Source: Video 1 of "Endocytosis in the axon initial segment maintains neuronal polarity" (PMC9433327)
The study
The authors use the PVD sensory neuron of living C. elegans, which has a highly branched dendrite and a single unbranched axon, to ask how membrane proteins are kept in the right compartment and what the axon initial segment (AIS), the zone between the two compartments, contributes.

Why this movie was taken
It is one of a pair comparing the behaviour of the same receptor in the dendrite (this movie) and in the AIS (a separate movie). DMA-1 is a transmembrane receptor needed for PVD dendrite branching; here it is tagged with GFP at its own gene, so levels are endogenous. No mutation or treatment is stated for this movie. The paper's general method is spinning-disk confocal imaging of anaesthetised L4 hermaphrodites. There is one panel, labelled "DMA-1-GFP (dendrite)", in greyscale that appears inverted (darker means more GFP). The printed clock runs from 0.0 to 29.7 s, with about 100 distinct frames, so roughly 0.3 s apart. The caption gives a 2 µm scale bar, but none is evident in the two frames seen.

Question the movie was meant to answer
How is DMA-1-GFP distributed in this region, and what, if anything, does the signal do over about 30 s?

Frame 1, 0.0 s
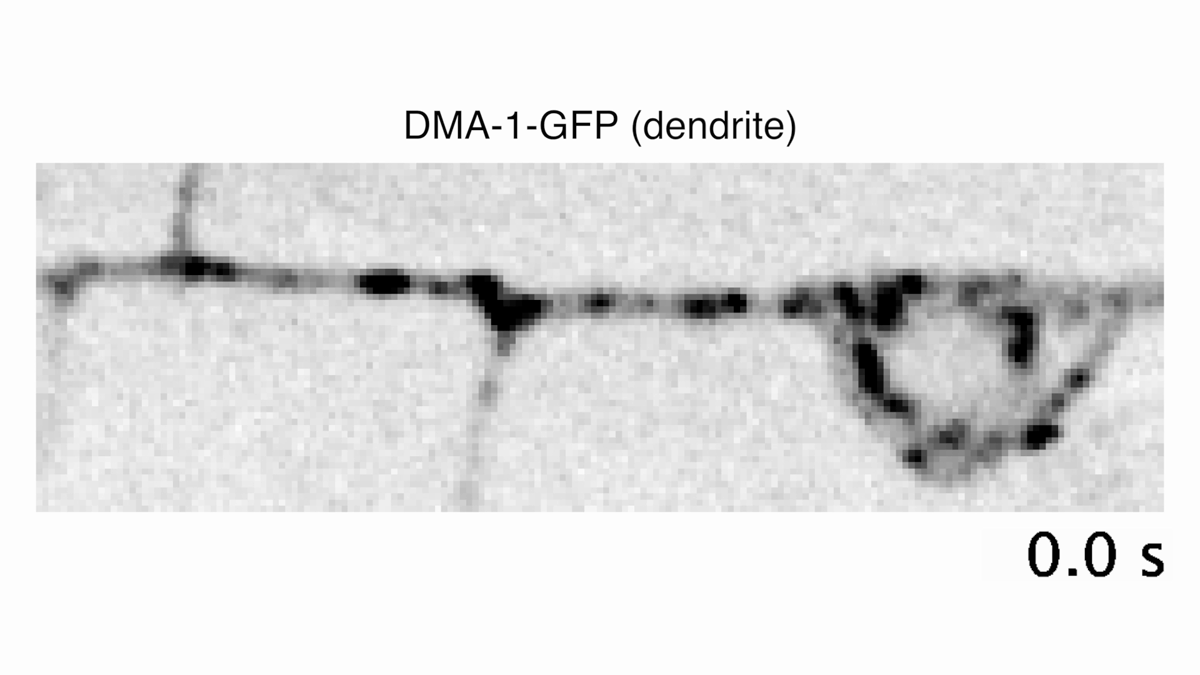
PVD, a sensory neuron lying against the worm's epidermis, builds its branched dendrite using DMA-1, a receptor that in other work binds a ligand complex of SAX-7/L1CAM, MNR-1 and LECT-2 and drives actin-based branch growth. DMA-1 is made in the cell body, carried outward in vesicles, inserted into the dendritic membrane, and partly taken back up by endocytosis. Because the GFP is on the endogenous gene, it reports both the surface and the vesicular pools.

Here the roughly triangular swelling is most likely the cell body: DMA-1 surrounds a pale centre, probably the nucleus, in dense clumps that could be Golgi or endosomes. The main dendrite leaves it carrying strong, uneven puncta over a weaker continuous signal, and thin side branches show mainly the fainter signal. The continuous part is probably surface receptor and the puncta probably vesicles or endosomes, though membrane clusters would look similar. A large accumulation sits where a side branch leaves the main dendrite, perhaps because cargo pauses there or because more membrane is present.

The receptor is thus already well supplied to the dendrite. One frame cannot separate moving carriers from parked ones; following individual puncta over 30 s tests that, for comparison with the AIS.

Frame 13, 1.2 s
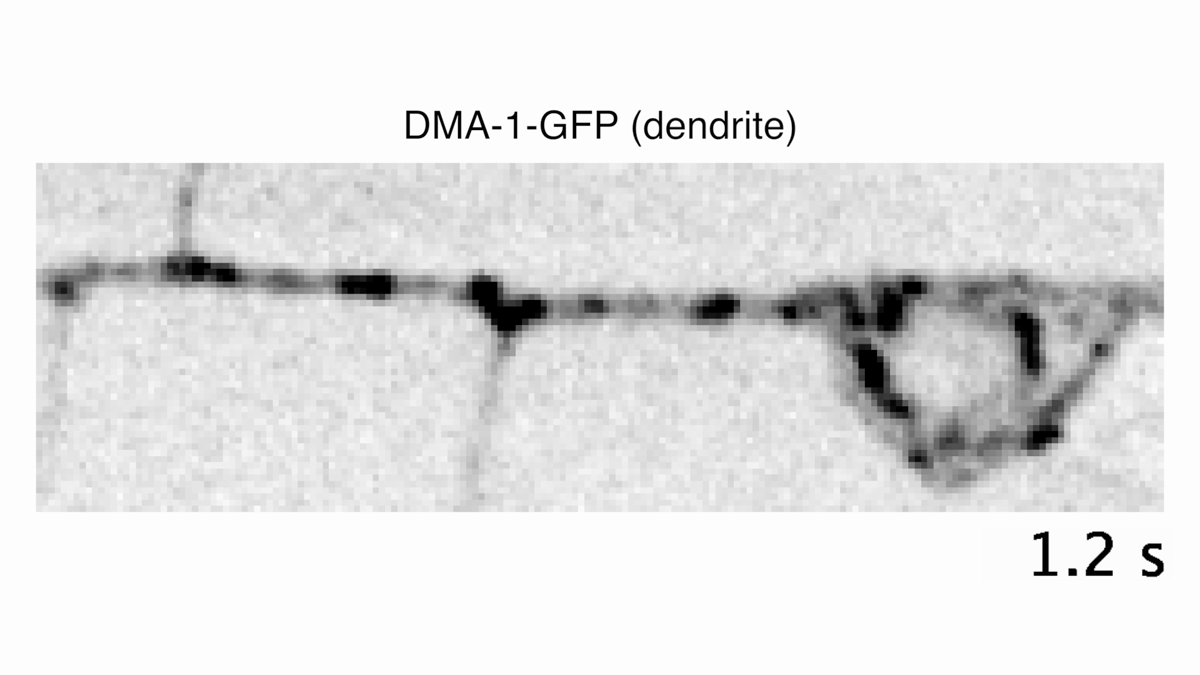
DMA-1 is partly in motion: within about a second some carriers shift and regroup while the larger stores stay put. In the main dendrite, two neighbouring puncta between the soma and the branch point close up into one by 0.3 s and remain so, through fusion or simple overlap, which this resolution cannot separate. Beyond the branch point, a small punctum on the soma side of the large one runs into it by 0.3 s, and by 1.2 s the large punctum bulges on its far side instead. A carrier passing outward through or alongside this store would fit. The branch-point accumulation barely moves, so these shifts are not just drift of the worm.

In the cell body, a small punctum advances along the edge away from a stationary clump. Beside the nucleus, a spot appears below a bar-shaped store by 0.9 s, then the bar is longer and the spot gone at 1.2 s, perhaps a carrier rejoining it or leaving focus.

Such rapid displacement favours vesicles or endosomes moved by microtubule motors over fixed membrane clusters, at least for these puncta; neither motors nor microtubules are labelled. The fainter, continuous signal, probably surface receptor, is unchanged.

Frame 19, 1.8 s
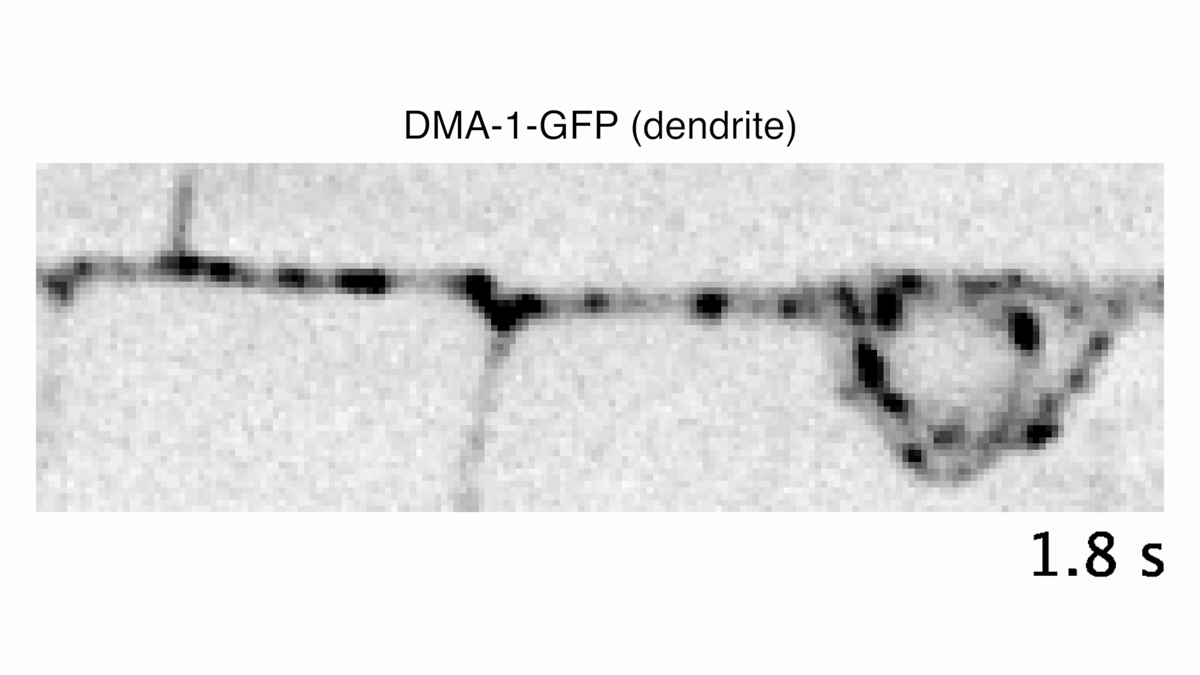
DMA-1 carriers keep splitting and regrouping while the main stores hold their places. Beyond the branch point, the large punctum extends on its side away from the soma at 1.5 s, and by 1.8 s a separate punctum lies just beyond it, in a stretch that held only faint signal at 1.2 s. The leading end lies farther from the soma in each frame from 1.2 to 1.8 s, so this carrier is heading outward from the store rather than arriving from the next branch point. It may have budded from the store, or be the small punctum that ran into the store a second earlier and passed through.

In the cell body, the bar beside the nucleus shortens into a compact oval by 1.5 s and stays so, with no separate spot below it. The lengthening at 1.2 s was therefore transient, which weakens my suggestion that a carrier had stably rejoined it; a tubule extending and retracting, or moving through focus, is also possible. Along the soma edge, a second small punctum appears by 1.5 s and persists.

The punctum between soma and branch point remains single and rounds up, favouring fusion or lasting association over a brief crossing.

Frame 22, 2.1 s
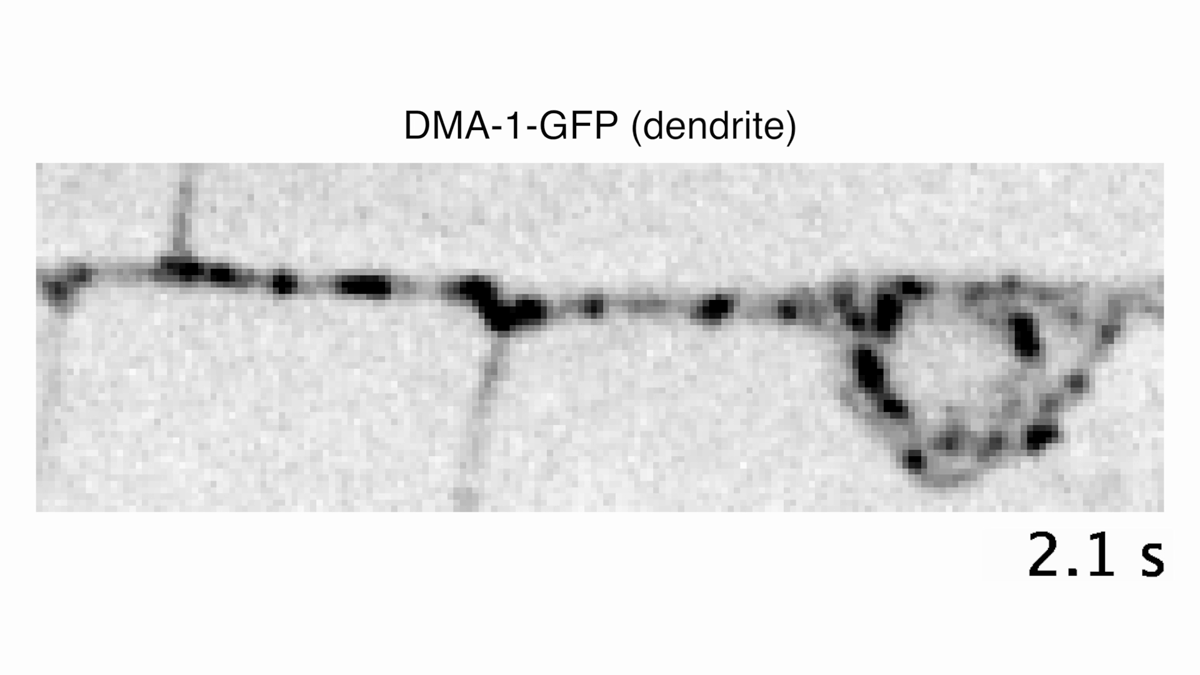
DMA-1 carriers keep moving at the edges of the cell body and in the dendrite, while the dense stores beside them stay in place. On the soma side opposite the main dendrite, the upper of the two small edge puncta moves farther toward the corner where another process leaves. Its lower neighbour shifts only with the whole cell, so the gap between them widens within 0.3 s. The upper punctum has moved only toward the corner since 0.3 s, so directed vesicle transport along the cortex fits better than random movement.

Where the main dendrite leaves the soma, a thin streak of DMA-1 resolves into a fainter spot and a denser one nearer the soma store. That could be a tubular carrier dividing, or two overlapping carriers separating.

Beyond the branch point, the punctum that appeared at 1.8 s tightens and lies farther from the large store. With the outward steps at 1.5 and 1.8 s, this makes a sustained run away from the soma, faster than the carrier on the soma edge.

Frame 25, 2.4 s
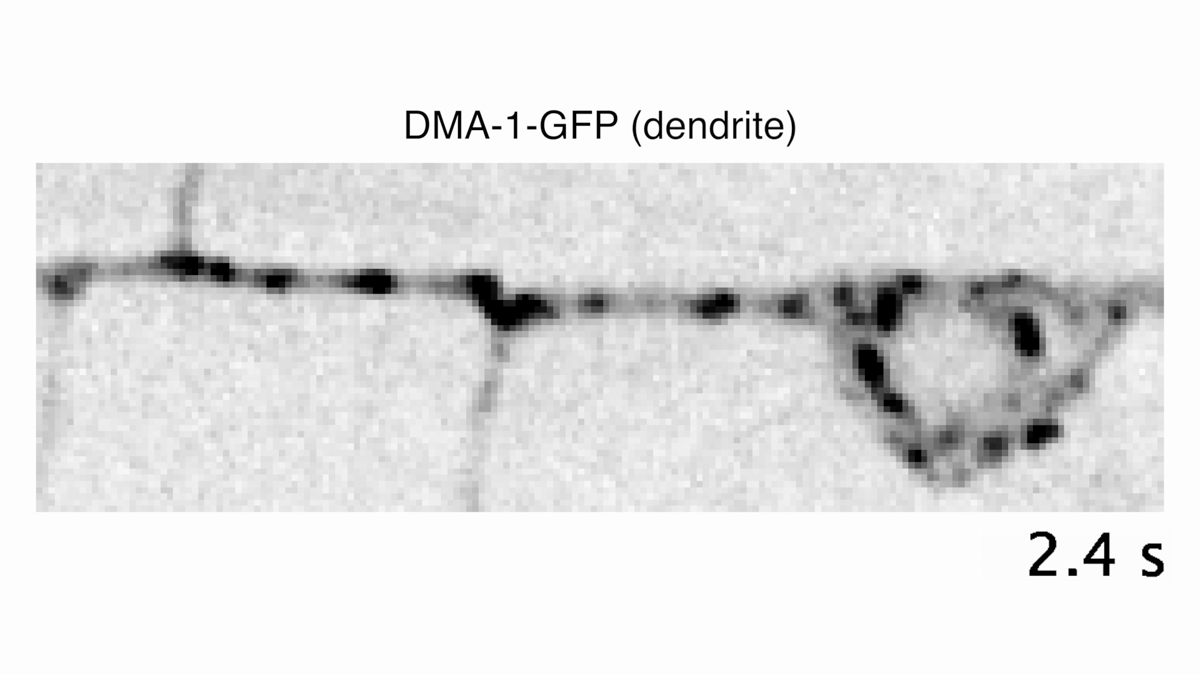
DMA-1 carriers keep travelling in the directions already seen, which strengthens the case for directed transport. Along the soma edge, the leading small punctum takes another step and now sits almost at the corner where the process opposite the main dendrite leaves. Its lower neighbour stays in place. Repeated steps the same way make random movement less likely and fit a vesicle hauled along the cytoskeleton, though it has not yet been seen to enter the process.

Beyond the branch point, the large store draws in on its side away from the soma while its near side holds. The punctum just beyond it edges slightly farther out, so the gap widens. A store recoiling after releasing a carrier would look like this, but so would internal rearrangement.

At the base of the soma, a faint spot becomes a dense punctum, perhaps a carrier coming into focus. The branch-point accumulation remains parked.

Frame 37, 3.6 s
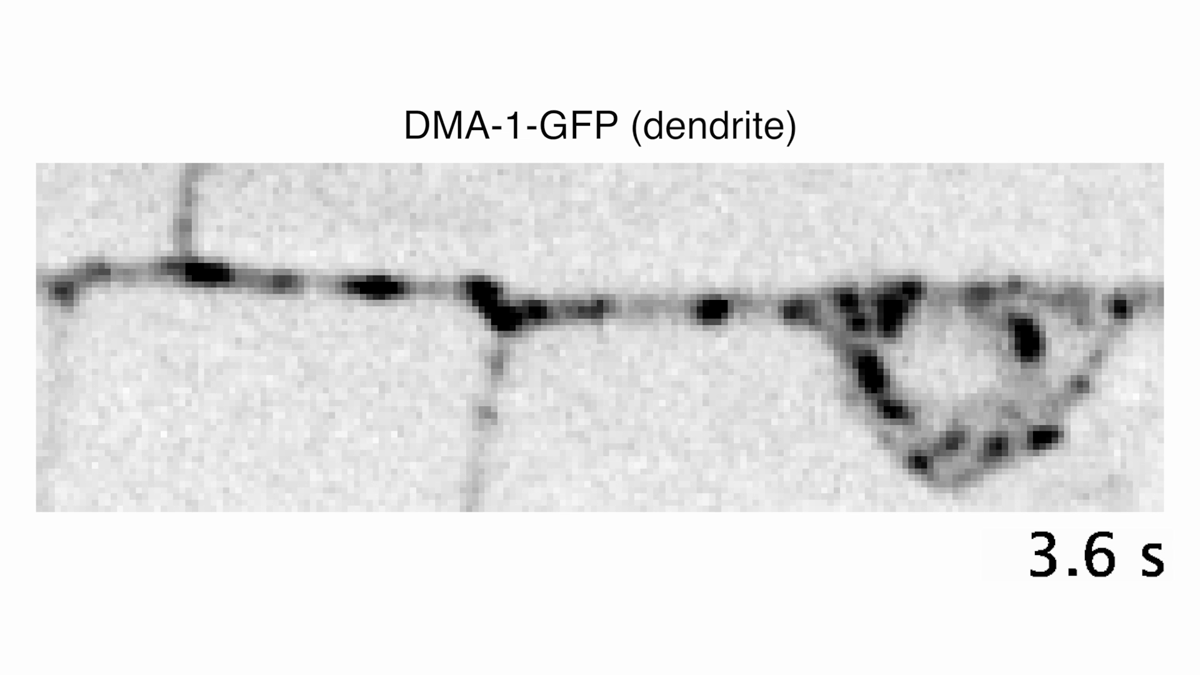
DMA-1 passes outward from one dendritic store to the next. Beyond the first branch point, the punctum that had been separating from the large store stretches at 2.7 s, reaches the near side of the second branch point by 3.0–3.3 s and merges with the signal there, leaving only weak signal behind. Since its position shifts outward throughout, a single carrier running between the two stores now fits better than a merger of stationary neighbours. From 0.3 s it has covered about two-thirds of a soma length in 3 s, a steady pace that suits a microtubule motor, though none is labelled.

In the cell body, the leading edge punctum almost stops near the corner, becoming denser through 3.6 s. Its run has therefore paused without visible entry into the process opposite the main dendrite; tethering or a barrier are possible causes, which this frame cannot distinguish.

A small punctum is also distinct within the thin side branch below the first branch point at 3.0 and 3.6 s. A spot lay closer to the junction at 1.5 s, so this is probably a carrier moving from the junction into the higher-order branch, though the signal is weak.

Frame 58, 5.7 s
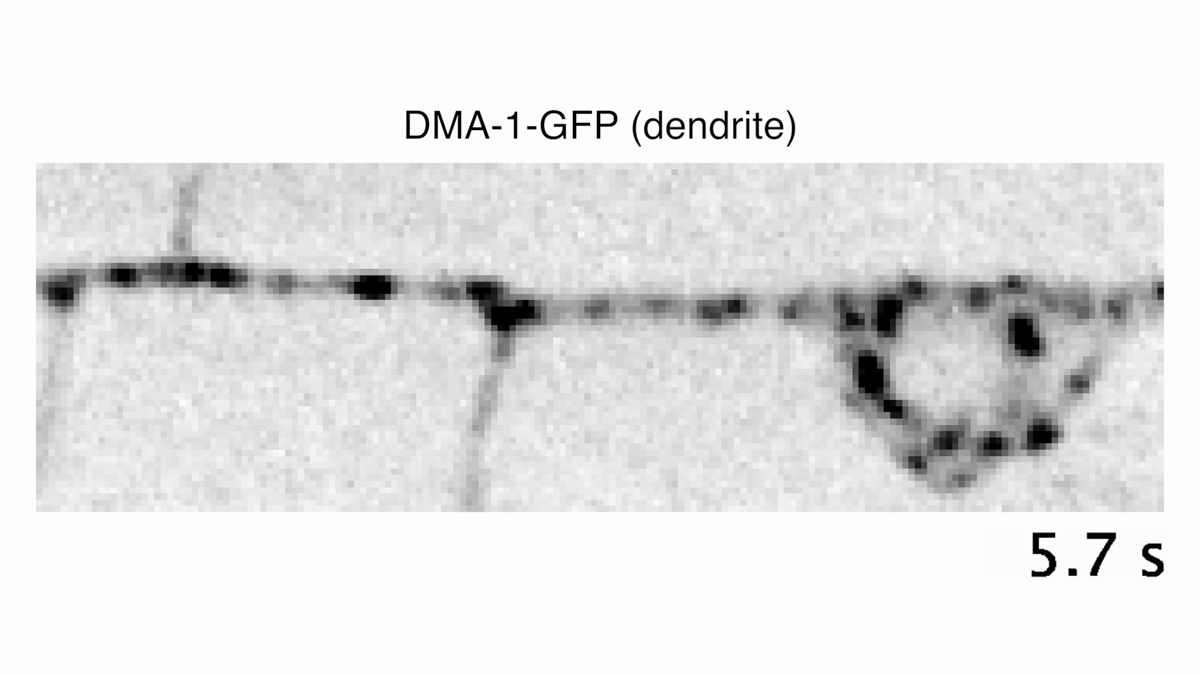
A DMA-1 carrier appears to divide at the corner of the soma, and one part travels into the process opposite the main dendrite. The paused punctum stretches toward that process by 4.2 s and separates in two by 4.5 s. The outer part keeps moving away, reaching the edge of view by 5.4 s, while a fainter part stays at the corner. Fission of a carrier under motor pull would fit, as would two overlapping vesicles parting. Either way, the earlier stop was a pause, not a lasting barrier to this cargo. The process is probably PVD's other primary dendrite, though nothing here marks its identity.

In the main dendrite, signal passes through the second branch point along the same line as the incoming run and emerges beyond it at 4.8–5.1 s, settling as a new punctum farther out by 5.4 s. The junction therefore did not stop this cargo, whether or not the carrier exchanged material there. Traffic also runs the other way: between the first branch point and the soma, a faint spot moves toward the soma from 4.8 to 5.7 s, while the punctum nearer the soma loosens into smaller spots.

The side-branch punctum fades at 3.9 s, with signal in the same stretch again by 4.5–5.1 s. Large soma stores persist.

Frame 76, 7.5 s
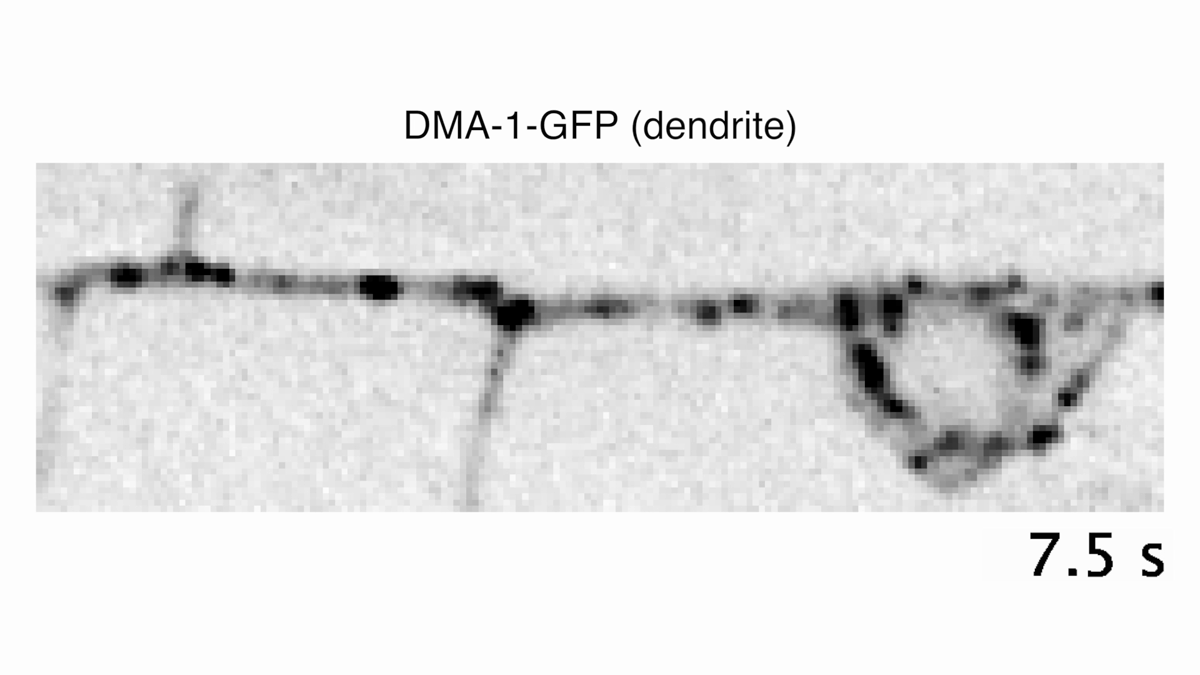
Stores inside the cell body now appear to release DMA-1 carriers, showing that these are not simply parked pools. The dense clump low on the soma edge sends out a short tip at 6.3 s, then by 7.2 s a chain of spots runs from it to the small edge punctum. By 7.5 s the clump is smaller and the newcomer has closed up with that punctum, on the route the earlier carrier took. A tubule pulled out and cut would fit, though no motor is marked.

The bar beside the nucleus also lengthens from 6.6 s and ends with a distinct lower spot, repeating its behaviour near 1 s, which makes tubule extension more likely than a focus change alone.

At the corner, the fainter part left behind moves outward and reaches the punctum waiting at the edge of view by 7.5 s. Both products of that split therefore went the same way.

Where the main dendrite leaves, signal shifts from the inner store toward the outer one. The large stores along the dendrite hold their places.

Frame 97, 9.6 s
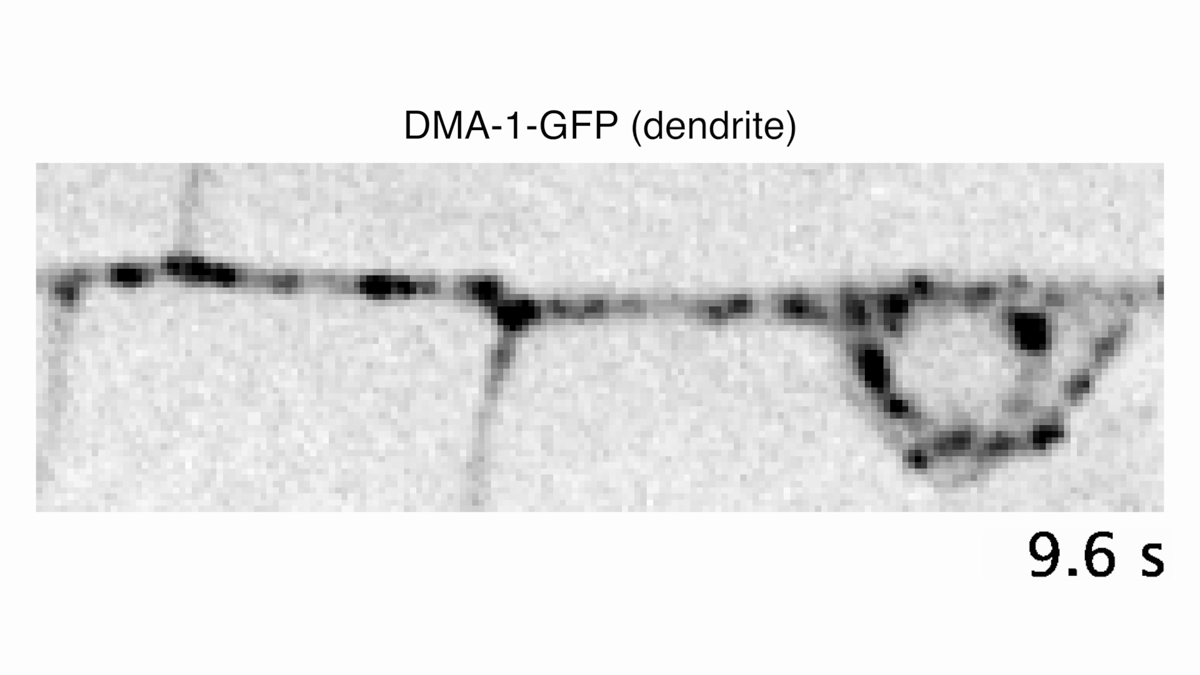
The soma now seems to feed DMA-1 into both processes at once. At the base of the main dendrite, the outer soma store weakens from about 8.4 s while signal builds just outside it, and by 9.6 s a distinct punctum sits in the proximal dendrite. A carrier leaving the store would fit, though its path is not fully resolved.

On the opposite edge, the merged punctum tightens, moves toward the corner by 8.1 s, then stretches and parts into two by 8.7 s. The outer part runs ahead and becomes a faint streak, repeating the earlier split on the same route. The punctum waiting at the edge of view has faded by 9.6 s, probably by moving on.

Beside the nucleus, the bar reabsorbs its lower spot, becoming compact by 8.4 s. This further supports a tubule that extends and retracts without releasing cargo.

Beyond the first branch point, the large store gains a tail toward the soma, either cargo arriving or a tubule pulled inward.

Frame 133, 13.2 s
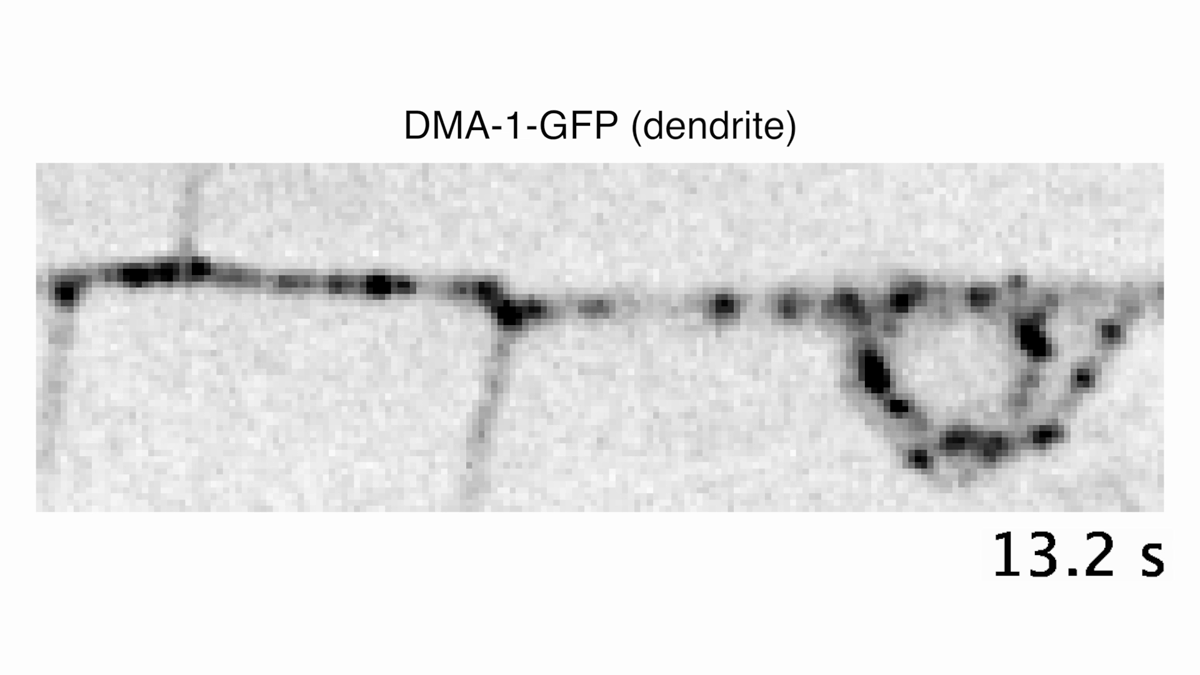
DMA-1 traffic toward the process opposite the main dendrite now slows to a pause, while cargo beyond the first branch point keeps moving outward. The streak nearing the soma corner condenses into a distinct punctum by 10.8 s. It and its trailing partner then barely move through 13.2 s, so this second departure has stalled just short of where the first one did. Tethering or a slow hand-over between tracks or motors could make this region a regular stop.

At the second branch point, cargo on the soma side of the junction crosses to its outer side between about 10.8 and 12.3 s and joins the punctum beyond it, filling the gap between them. Onward transport fits, although one carrier cannot be followed across. The outermost branch point in view shows no clear gain over this period.

The punctum that appeared in the proximal dendrite has shifted only slightly outward and weakened, so it is not yet evidence of a sustained run. Nearer the first branch point, another punctum steps outward from about 12.6 s. The bar beside the nucleus lengthens again toward the soma base.

